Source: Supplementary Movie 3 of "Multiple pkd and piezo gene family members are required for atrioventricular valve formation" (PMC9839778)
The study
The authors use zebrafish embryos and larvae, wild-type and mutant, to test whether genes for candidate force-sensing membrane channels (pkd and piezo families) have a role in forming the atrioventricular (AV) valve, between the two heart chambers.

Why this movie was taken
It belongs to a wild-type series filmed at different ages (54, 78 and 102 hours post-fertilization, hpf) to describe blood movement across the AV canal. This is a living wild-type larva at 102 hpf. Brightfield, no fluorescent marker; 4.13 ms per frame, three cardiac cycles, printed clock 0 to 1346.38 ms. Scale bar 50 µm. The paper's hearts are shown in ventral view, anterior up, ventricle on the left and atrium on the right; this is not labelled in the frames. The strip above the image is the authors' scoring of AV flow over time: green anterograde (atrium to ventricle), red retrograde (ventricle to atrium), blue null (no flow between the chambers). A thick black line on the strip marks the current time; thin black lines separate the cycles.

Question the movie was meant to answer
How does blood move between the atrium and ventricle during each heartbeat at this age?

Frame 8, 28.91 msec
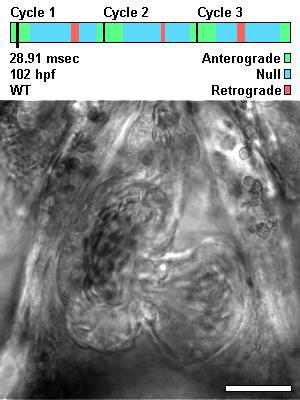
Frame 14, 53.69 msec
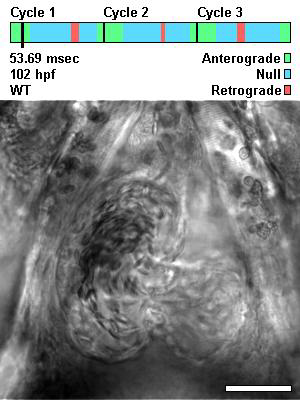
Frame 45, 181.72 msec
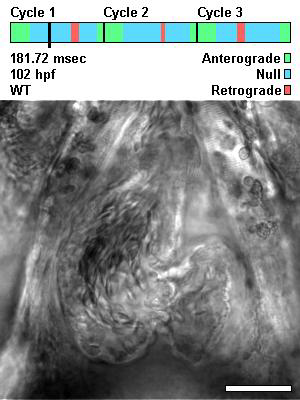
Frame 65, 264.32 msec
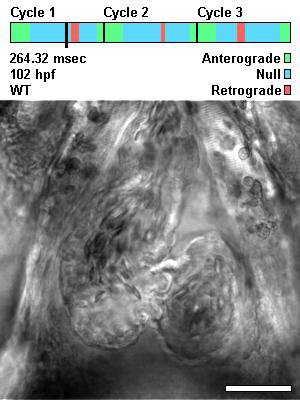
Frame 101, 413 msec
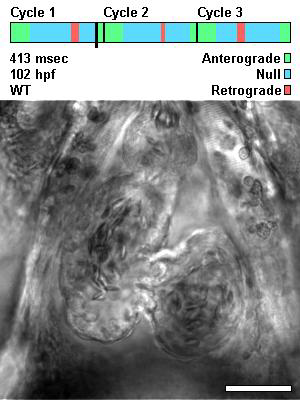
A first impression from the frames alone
AV junction moves toward the ventricle during each ejection while the atrium refills, like a piston. Seen: the bright anterior canal tissue lies farthest toward the atrium after atrial emptying (frames 28, 140, 243). It then shifts toward the ventricle through ejection (to about frames 84, 187, 308), by roughly 10 µm judged by eye from the contact sheets. Over the same interval the atrium enlarges and darkens with erythrocytes while no cells visibly cross the canal. Established: in mammals, systolic descent of the AV plane helps draw blood into the atria. Inference: the shortening larval ventricle may pull the canal and stretch the relaxing atrium, so ventricular systole would actively help venous return. The late inward movement of the lateral atrial wall fits the same pull. The notes treated refilling as simple venous inflow.

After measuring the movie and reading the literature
Valve ring shifts as larval fish ventricle empties
In all three beats of one four-day-old zebrafish larva, the tissue between the two heart chambers slides about 16 micrometres toward the ventricle as the ventricle empties and the atrium refills, but the movie cannot show that this slide draws blood in, and part of the refilling happens after the ventricle has stopped emptying.

What cannot be tested comes first. Whether the ventricle draws blood into the atrium needs a stopped ventricle, venous velocity or pressure, and three-dimensional volume. None is available, so the cause stays open.

The motion itself is real and larger than first judged. In 3 of 3 beats, both sides of the atrioventricular (AV) canal move 15-18 µm toward the ventricle and its outflow end while fixed landmarks drift under 1 µm. The atrial floor and lateral wall move in other directions, so the heart is not simply translating. Meanwhile the atrium grows from about 3200 to 5060 µm² in the optical plane and the ventricle falls from about 10,300 to 7450 µm². The atrium darkens, consistent with red-cell entry. The authors score a short retrograde episode inside the interval in each beat, so the claim of no crossing cells is slightly too strong.

Some features fit a pull. Ventricular emptying begins first, and AV velocity follows it by 4-5 frames. The canal side accounts for 55-57% of the swept gain in atrial area, and the lateral wall moves inward early, as if dragged. Atrial growth almost stops when emptying stops.

Others speak against it. The atrium starts growing slightly before the canal moves, with a large early share from its floor. After the pause it grows again as fast as during ejection, while the ventricular base descends, so filling does not require ventricular shortening. The inward lateral wall could be a trailing atrial contraction, and it is absent in the two other wild-type movies. Pull, push and pericardial coupling cannot be separated.

In four other larvae the shift accompanies ventricular emptying in 12 of 12 beats, including mutants with heavy regurgitation, so it does not need a closing valve. In the 78 hpf wild type the two sides move unequally and tracking is weak. There is one larva per condition.

The source paper measures flow direction, heart rate and chamber diameter, not canal position; Figs. 1, 2, 3, 6 and S1 do not measure the shift. In adult humans, AV plane motion driven by ventricular contraction is already said to enlarge the atrium (PMC12241113). I found no larval zebrafish measurement in ten searches. This is a clean measurement of a familiar motion, with a possible two-phase filling pattern seen in one larva; active aspiration remains a hypothesis.

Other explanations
1. Venous pressure fills the relaxed atrium, which pushes the canal. For: atrial growth starts before AV motion; late filling and late AV shift continue without shortening of the ventricular base (3 of 3 beats). Against: inward lateral wall in early ejection; AV speed follows ventricular speed. As main cause of AV motion in ejection about 0.15; likely in late filling.
2. Trailing atrial contraction, or sinus venosus contraction. For: the inward lateral wall at phase 28-46 may simply be the end of the atrial contraction wave, which would remove the best sign of a pull; the second filling phase comes just before atrial systole and could be sinus contraction (inference, inlet not visible). Against: total atrial area is already rising at phase 28-46.
3. Pericardial coupling: the emptying ventricle lowers pericardial pressure and draws the atrium out. Would look the same. Atrial plus ventricular area varies between about 14,000 and 12,400 µm², in one plane only. Not excluded.
4. Motion through the focal plane could mimic area change. Not excluded for areas; it does not explain the tracked shift of both canal sides.
5. Whole-heart or stage motion: excluded by fixed landmarks and differing wall directions.
6. Shape change of the bright tissue alone: excluded, the anterior junction and posterior notch move equally.
7. Refilling by regurgitation: brief in this movie; prominent in the triple mutant, where the shift still occurs in 3 of 3 beats.

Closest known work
Nearest opened: PMC12241113 (passages), adult human: it states that AV plane motion driven by ventricular contraction gives a reciprocal increase in left atrial volume and that atrial reservoir strain comes from this descent. Same motion and same proposed mechanism, so the idea is established in mammals. What is left as new is only its measurement in larval zebrafish. PMC3751826 (opened, passages): zebrafish 20-120 hpf moving-wall flow model; the passages read do not report AV displacement or ventricle-driven filling. PMC8794269 (opened, passages): zebrafish AV flow profiles and heart forces; none in the passages read. PMC5330030, PMC7052588 and PMC4328963 (not opened, abstracts): AV plane displacement in mammals, about 60% of left ventricular stroke volume, and its hydraulic return. Filling of fish atria by ventricular systole through a stiff pericardium is recalled as classical fish physiology; it is a lead only, and searches 15 and 30 found no paper. Ten searches found no larval zebrafish measurement; older zebrafish papers outside the open library may show it.

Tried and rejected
Correlations between AV velocity and chamber area rates (r 0.72-0.80) are not used as evidence of cause, because the AV points form part of both outlines; ventricular base velocity is used instead. The area timings share part of this weakness. The lag of atrial growth behind ventricular emptying fits poorly (r 0.61-0.71). The atrial floor point tracked poorly (minimum correlation 0.60), so the floor share of the area gain is the weakest number. First tracking of the other movies covered one cycle with poor landmarks; repeated over three cycles with better landmarks, which raised the pkd1a shift from about 7 to 11-17 µm and showed unequal sides at 78 hpf WT. Reading the strip colours failed twice at wrong rows and was repeated. Venous inflow velocity could not be measured.

